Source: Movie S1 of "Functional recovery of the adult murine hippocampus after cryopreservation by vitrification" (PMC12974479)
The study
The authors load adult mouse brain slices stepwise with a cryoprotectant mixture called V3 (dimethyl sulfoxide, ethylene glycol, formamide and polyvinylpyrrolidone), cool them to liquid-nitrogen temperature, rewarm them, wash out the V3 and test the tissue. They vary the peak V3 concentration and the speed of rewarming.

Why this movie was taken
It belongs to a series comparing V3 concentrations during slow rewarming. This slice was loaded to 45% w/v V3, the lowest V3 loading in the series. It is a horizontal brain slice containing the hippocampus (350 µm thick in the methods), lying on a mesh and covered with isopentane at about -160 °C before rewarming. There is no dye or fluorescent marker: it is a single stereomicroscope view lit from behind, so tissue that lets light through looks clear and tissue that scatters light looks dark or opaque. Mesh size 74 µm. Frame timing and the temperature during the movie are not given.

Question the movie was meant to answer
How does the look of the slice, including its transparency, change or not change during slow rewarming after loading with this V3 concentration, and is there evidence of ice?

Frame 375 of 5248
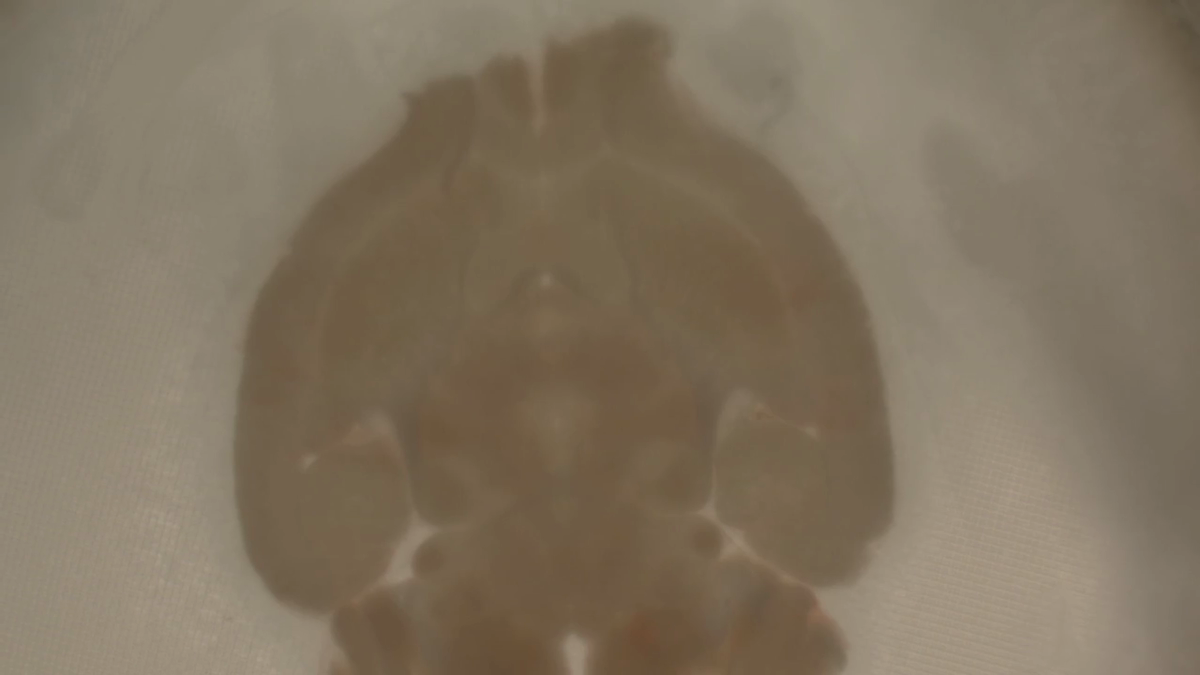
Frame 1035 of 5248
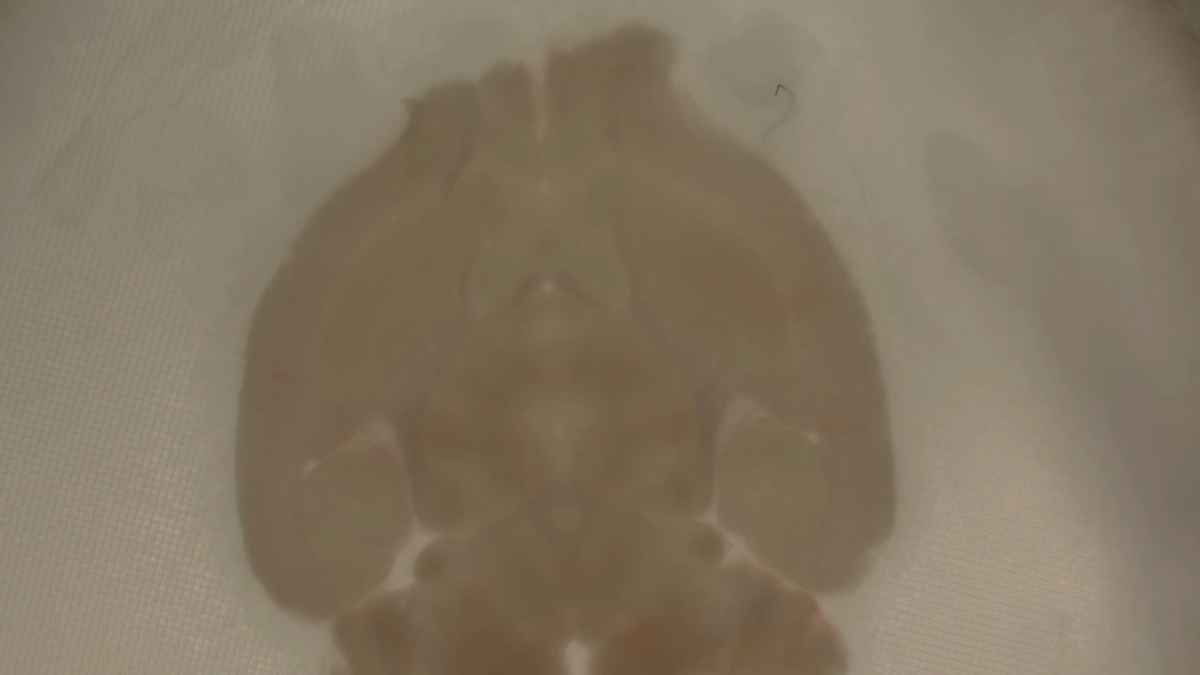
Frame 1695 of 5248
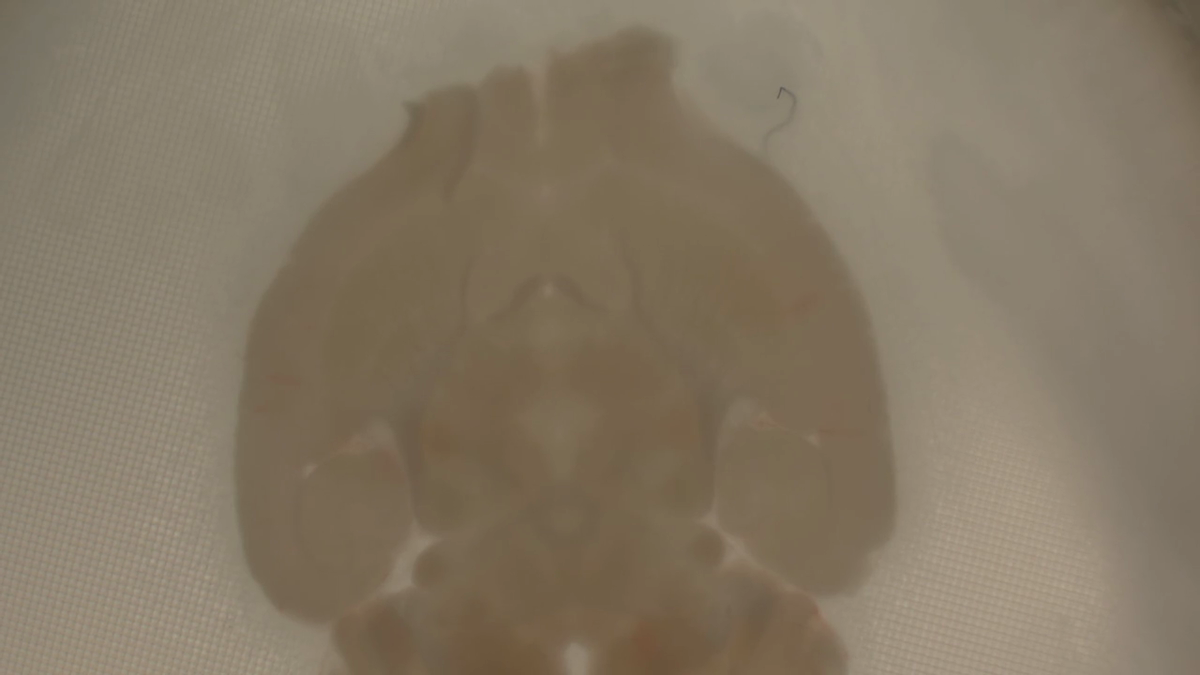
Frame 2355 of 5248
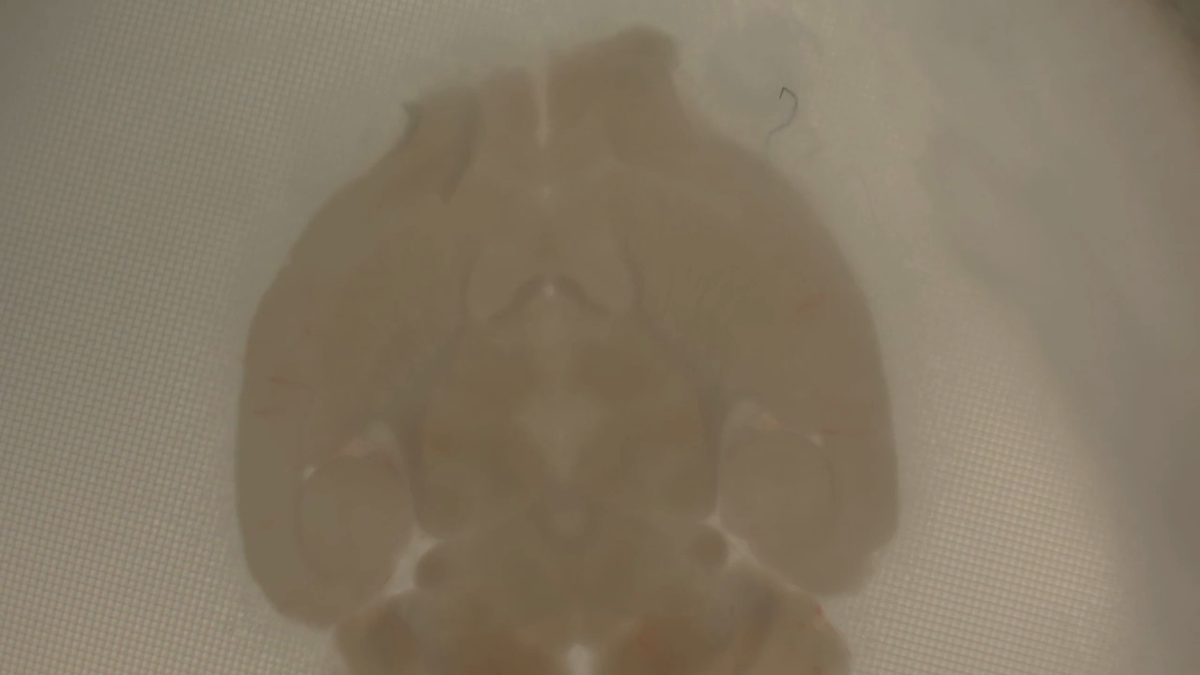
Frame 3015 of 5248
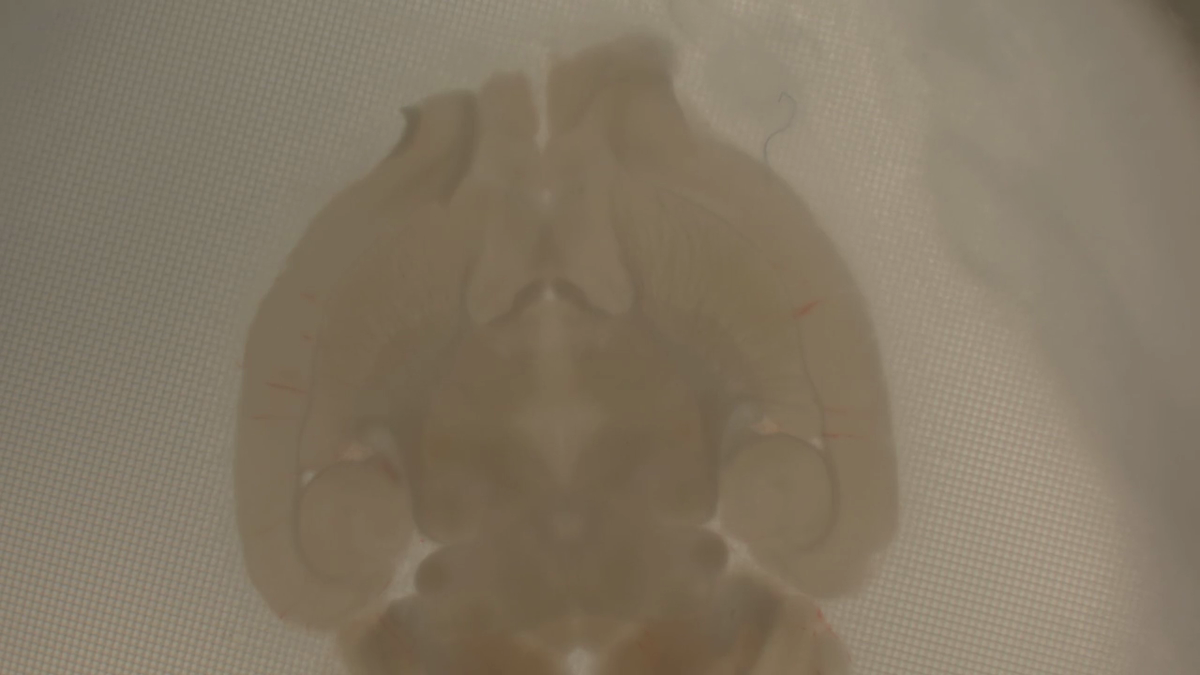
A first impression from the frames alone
Different myelinated structures turn dark in sequence, not together. Seen: dark septal borders and the midline arch emerge by roughly frames 600-1500, the hippocampal band around 1350-2350, striatal streaks and the capsule beside the hippocampus mainly around 2350-3015, and the frontal capsule around 3150-3300. The notes treat the reversal mostly as one event. Inference: each structure may cross its own balance between ice scatter and myelin scatter, set by local water, myelin density, fibre angle or V3 uptake. A temperature gradient or uneven haze could also stagger the times. A reproducible anatomical order would turn the movie into a map of local ice or V3 content.

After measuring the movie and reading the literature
Outer fibre sheet reverses last in thawing slices
In three thawing mouse brain slices, nerve-fibre tracts turned darker than nearby tissue in a roughly repeated order, with the thin outer fibre sheet changing from bright to dark after 14 of 15 deeper tract traces; whether this reflects ice, myelin or uneven warming is untested.

The causes could not be tested here: the movies give no temperature, ice, V3 or myelin measurement and no slice was rotated. What can be measured is the brightness of each tract relative to tissue on both sides.

In the 45% V3 slice, tracts do not all become visible together, but the described sequence mixes two things. Six of 12 traces (arch, septal borders, hippocampal bands) are on average already darker than their flanks at the start and only gain contrast, the left hippocampal band from noise level. The six capsule traces reverse from bright to dark: beside the hippocampus at 2116 and 2233, in front at 2737 and 2755, and mid-laterally at 2836 and 3232. Striatal bundles gain most contrast between about 2600 and 3250.

The order roughly repeats. Over three slices, 14 of 15 medial or hippocampal traces are dark before the first capsule segment of the same slice, and 13 of 14 capsule segments reverse, some weakly. The exception to the order is the right side of the 53% slice. But deep tracts are not always dark when frozen: arch and hippocampal band start bright in the 52% slice, and hippocampal bands in the 53% slice. By eye, 54%, 56% and 0% slices show a similar split while frozen. In the 65% slice that stays clear, the capsule is dark throughout.

My preferred reading, at about 45%, is a common loss of ice scatter over fixed myelin darkness. Supporting it, 11 of 12 half-times in the main movie lie within 2503-2935, and crossing time follows final darkness (Spearman 0.91; 0.76 at 52%). Against it, that correlation is 0.49 and not significant at 53%, and half-times spread over 2248-3200 at 52% and 2409-3102 at 53%, where they follow anatomy. Tract-specific melting or V3 content therefore remains possible. So does uneven warming: the left background clears first, and the 52% capsule crosses about 500 frames earlier on the left. Dimming haze alone cannot give opposite signs in neighbouring tracts. Part of the bright band may be adjacent tissue, since it is wider than the final dark line.

The source paper pictures the reversal in SI Figs S3 and S4, but the passages read discuss whole-slice opacity. The nearest other paper opened shows regional differences in formamide clearing, without ice. What is left as new is a timed order in three slices, not a map of ice. Replicate slices rotated in the dish, with a thermocouple, myelin stain and Raman mapping, would decide.

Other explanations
1) Tract-specific melting or V3 content (about 25%). For: half-times in S3 follow anatomy; in S1 80% times are 2998-3097 beside or in the hippocampus versus 3115-3205 for arch, septum and right frontal capsule. Against: S1 half-times mostly overlap; a similar split exists without V3 (by eye, one slice).
2) Uneven warming or haze clearing (about 20% as main cause; certainly contributes). For: left background clears before right in S1; S2 lateral capsule crosses at 2528 left, 3053 right, as large as steps between tracts; medial-to-lateral order could follow a warming gradient, and no slice was rotated. Against: haze that only dims contrast cannot reverse it; neighbouring tracts have opposite signs at the same time.
3) Geometry or blur (about 10%). For: the bright band is wider (about +/-8-10 px) and sometimes about 4 px off the final dark line, so it may partly be adjacent tissue. Against: reversals occur on the same traced line in 13 of 14 segments.
4) Registration, focus or compression alone: unlikely for the capsule, seen on both sides in three slices, but limits every near-zero time.

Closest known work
Nearest opened besides the source: PMC6393517, formamide clearing of mouse brain slices. Same: optical attenuation differs by region (about 5 per mm corpus callosum, 3 cortex before clearing) and white matter gains little imaging depth; V3 also contains formamide. Different: no ice, no rewarming, no contrast reversal or timing. Source PMC12974479 (passages and figures opened): pictures the same reversal, does not describe or time it. Left as new: the measured capsule reversal and tract order in three slices. Abstracts only: PMC9788127, electrical permittivity of bovine grey and white matter after freezing; PMC7063473 and PMC12510258, anisotropic scattering of myelinated tissue. Five searches (34-37, 39) found no report of tract-by-tract reversal on rewarming; they cover only PubMed Central titles and abstracts.

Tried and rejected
Frame-to-frame phase correlation missed slow drift; replaced by keyframe template matching. Checks returned no output; a check failed. S1 fimbria dropped because it borders a bright ventricle: both sides dark throughout, so inclusion would not oppose the order. S3 right-lateral capsule ended at +0.005, counted as the one failure and left out of correlations. Steepest-slope times were unstable (SD 287-753 frames). Mesh power through tissue is contaminated early by texture and compression. My first version said the shared course explained the sequence and that deep tracts start dark in general; S2 and S3 do not bear out either, so both were narrowed. It also listed the S2 septal strip as an exception; never-bright is consistent with the order.

